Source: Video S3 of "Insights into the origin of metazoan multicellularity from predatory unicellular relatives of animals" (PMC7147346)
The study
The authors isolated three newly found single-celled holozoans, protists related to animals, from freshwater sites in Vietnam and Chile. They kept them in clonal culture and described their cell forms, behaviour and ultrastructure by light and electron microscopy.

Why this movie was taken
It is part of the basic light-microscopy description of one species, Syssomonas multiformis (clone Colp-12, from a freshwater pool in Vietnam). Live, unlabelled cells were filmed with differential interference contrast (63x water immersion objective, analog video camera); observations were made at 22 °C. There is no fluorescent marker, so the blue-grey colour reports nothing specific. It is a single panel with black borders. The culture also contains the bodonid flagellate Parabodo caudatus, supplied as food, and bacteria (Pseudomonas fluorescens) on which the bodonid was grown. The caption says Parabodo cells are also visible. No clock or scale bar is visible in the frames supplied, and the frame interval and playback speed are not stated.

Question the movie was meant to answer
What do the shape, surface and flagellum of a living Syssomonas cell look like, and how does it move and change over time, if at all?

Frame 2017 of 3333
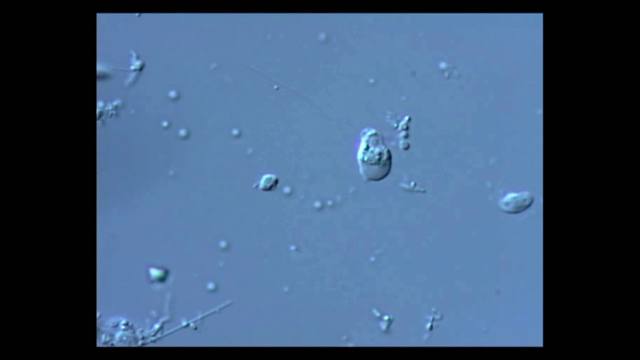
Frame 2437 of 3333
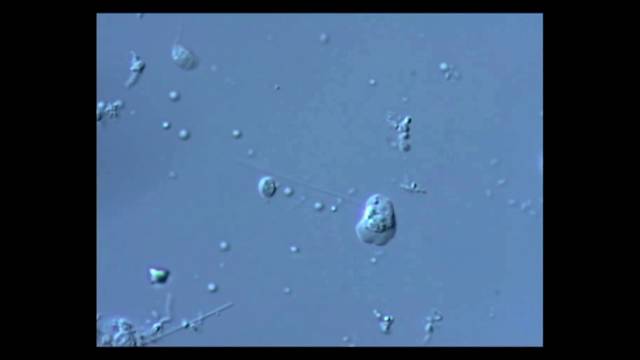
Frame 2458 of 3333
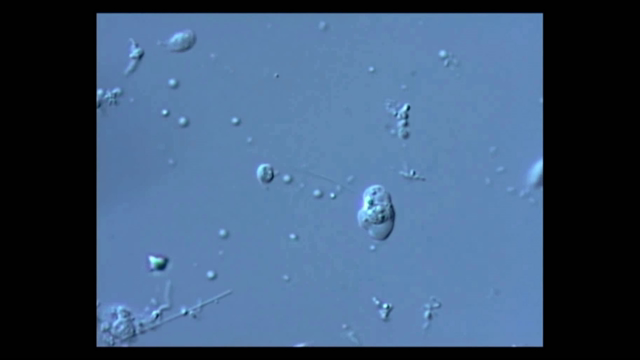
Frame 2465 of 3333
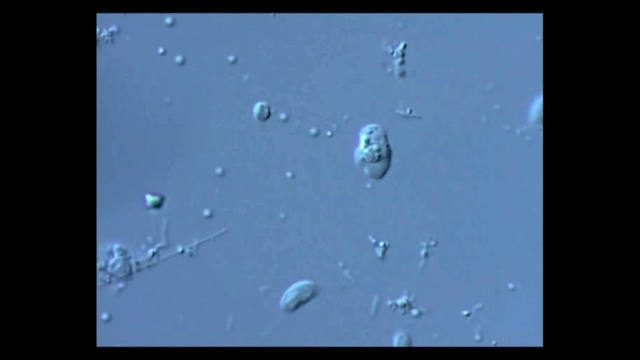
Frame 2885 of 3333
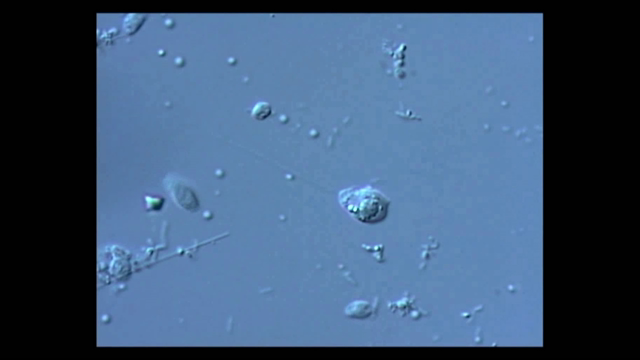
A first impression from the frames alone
The clear front splits into competing lobes, one wins, and then it disappears. Seen: a shallow front (2381) becomes two or three notched, granule-free lobes (2437). One dominates beside a shrinking shoulder (2458-2476), and by 2571 granules fill most of the front. The flagellum keeps nearly the same angle through 2437-2465, so a large body rotation is less likely. Inference: several sites of cortical yielding or protrusion compete and one takes the cytoplasm, as in bleb-based or lobose steering. A sharp granule boundary suggests a gel-like barrier or cortical scar behind the lobe.

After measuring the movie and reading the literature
A crawling animal relative advances by successive clear lobes
One crawling single-celled relative of animals pushed out a clear lobe that stopped and was filled by the cell body while a second clear lobe bulged out beside it, much as crawling amoebae do.

Two limits come first. Competition between lobes was tested and not supported: left and right edge speeds were not significantly opposed (r = -0.10), although the test is weak. Whether the lobes are pressure-driven blebs or actin-filled cannot be tested in this unlabelled movie without a timebase. All counts come from one cell.

Syssomonas is a flagellated relative of animals that can settle and crawl. The first reader saw its clear front split into competing lobes, one of which won and then vanished. The lobes are real, but the story needs changing.

At frame 2377 the front is a thin clear rim. A smooth granule-free lobe then bulges on the left. With stage motion removed, its edge advances 13 pixels between 2383 and 2413 and stands still to 2467. Meanwhile a second clear lobe rises on the right, gaining 12.5 pixels between 2425 and 2455, with a sharp notch between them. So this is succession more than simultaneous splitting. The older lobe barely retracts; granules enter it and it joins the body. Nor does the right lobe keep its lead: the left side advances about 11 pixels in 2473-2503. Clear area peaks near 2437, is almost gone at 2509, and partly returns.

The camera does not explain it, since the right lobe has formed before the large stage move. Rolling is unlikely in the key frames, because the rear keeps its organelle layout with rotation of 8 degrees or less; that evidence weakens after 2500. A vacuole is unlikely, because the clear zone is the outer outline and admits granules.

I then measured two later events. At 2815-2857 a new lobe advanced about 10 pixels beside a front that stood still. At 2989-3043 the older side pulled back as the new lobe grew. So the standstill pattern holds in 2 of 3 measured events, and the notch in 1 of 3. Five other movies contained no comparable crawling cell.

The best explanation, inferred, is ordinary lobose crawling. The paper already says these cells crawl with anterior lobopodia, labels one in Fig. 2j, and in Fig. 1c draws what looks like a clear front. The supplement shows feeding and starch instead. The passages read do not describe how one lobe replaces another.

The nearest known result is in Dictyostelium, where most splits are dead ends: the old pseudopod merges with the body as a new one extends beside it. What is left as new is seeing this in one flagellum-bearing Syssomonas cell. Counting many lobe cycles in several cells, at a known frame rate and with an actin label, would test order and mechanism.

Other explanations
1. Body rolling. Against: rear layout stable with 8 deg or less in the key window, outline takes new ground. For: rear correlation falls and rotation reaches 12 deg after 2500, so tilt may contribute to the later frames. About 5% for the main event.
2. Vacuole in the front. Against: the clear zone is the outer outline, is notched, and admits granules; vacuoles in Fig. 5 are enclosed. About 4%.
3. Focus or stage artefact. Against: left advance and right onset (2383-2449) precede the large stage move. It does affect 2539 and the 2473 dip. About 2%.
4. True competition or mutual inhibition, as an addition to lobose crawling. Compatible, but the one test gave no support: about 20%.
5. Independent lobes in turn: the default.
6. Whole-cell turning rather than lobe succession: likely contributes to the third event (2989-3055), where one side retracts as the other extends.

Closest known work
Nearest opened: PMC2668753, Dictyostelium. Same: a new pseudopod splits from the existing one; most are 'dead-end' splits, where the body flows into the new one and the old one merges with the body; often alternating left/right. Differs: Amoebozoa, about 2000 pseudopods, statistics. Left as new: seeing the pattern, in one cell, in a flagellum-bearing Syssomonas.
PMC7895527 (opened): confined choanoflagellates make F-actin-free blebs that regain a cortex. Same: holozoan flagellate made lobose. Differs: actin label, confinement, flagellum retracted.
PMC9337749 (opened): bleb review; blebs up to about 2.5 um/s versus <1 um/s for polymerisation-driven edges in Dictyostelium; consecutive blebs.
PMC7147346 (opened): same movie; anterior lobopodia and a drawn front, no dynamics in the passages read.
Not opened, abstracts only: PMC12088397, model of pseudopods competing for actin until one wins; PMC9307759, occasional hyaline bulging at the front of an amoeba.

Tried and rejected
Measurements against the reading: left/right anticorrelation absent (r = -0.10); third event shows retraction; both sides advance in 2377-2419; rear correlation falls after 2500.
Method failures: first tracking jumped to debris after the stage move; later tracking is loose where the cell meets debris or prey. First registration returned zero because of the black border, replaced in a check. Radial clear-width was dominated by the DIC rim and discarded. Rays at 90 and 110 deg after about 2473 touch a debris particle and are not used. The 955-1015 window used rays that missed the upward-facing front, so it is not counted. Segmented area varies too little and too noisily to measure volume transfer. Physical speed not computed: no timebase or scale. A search for the original species description failed.

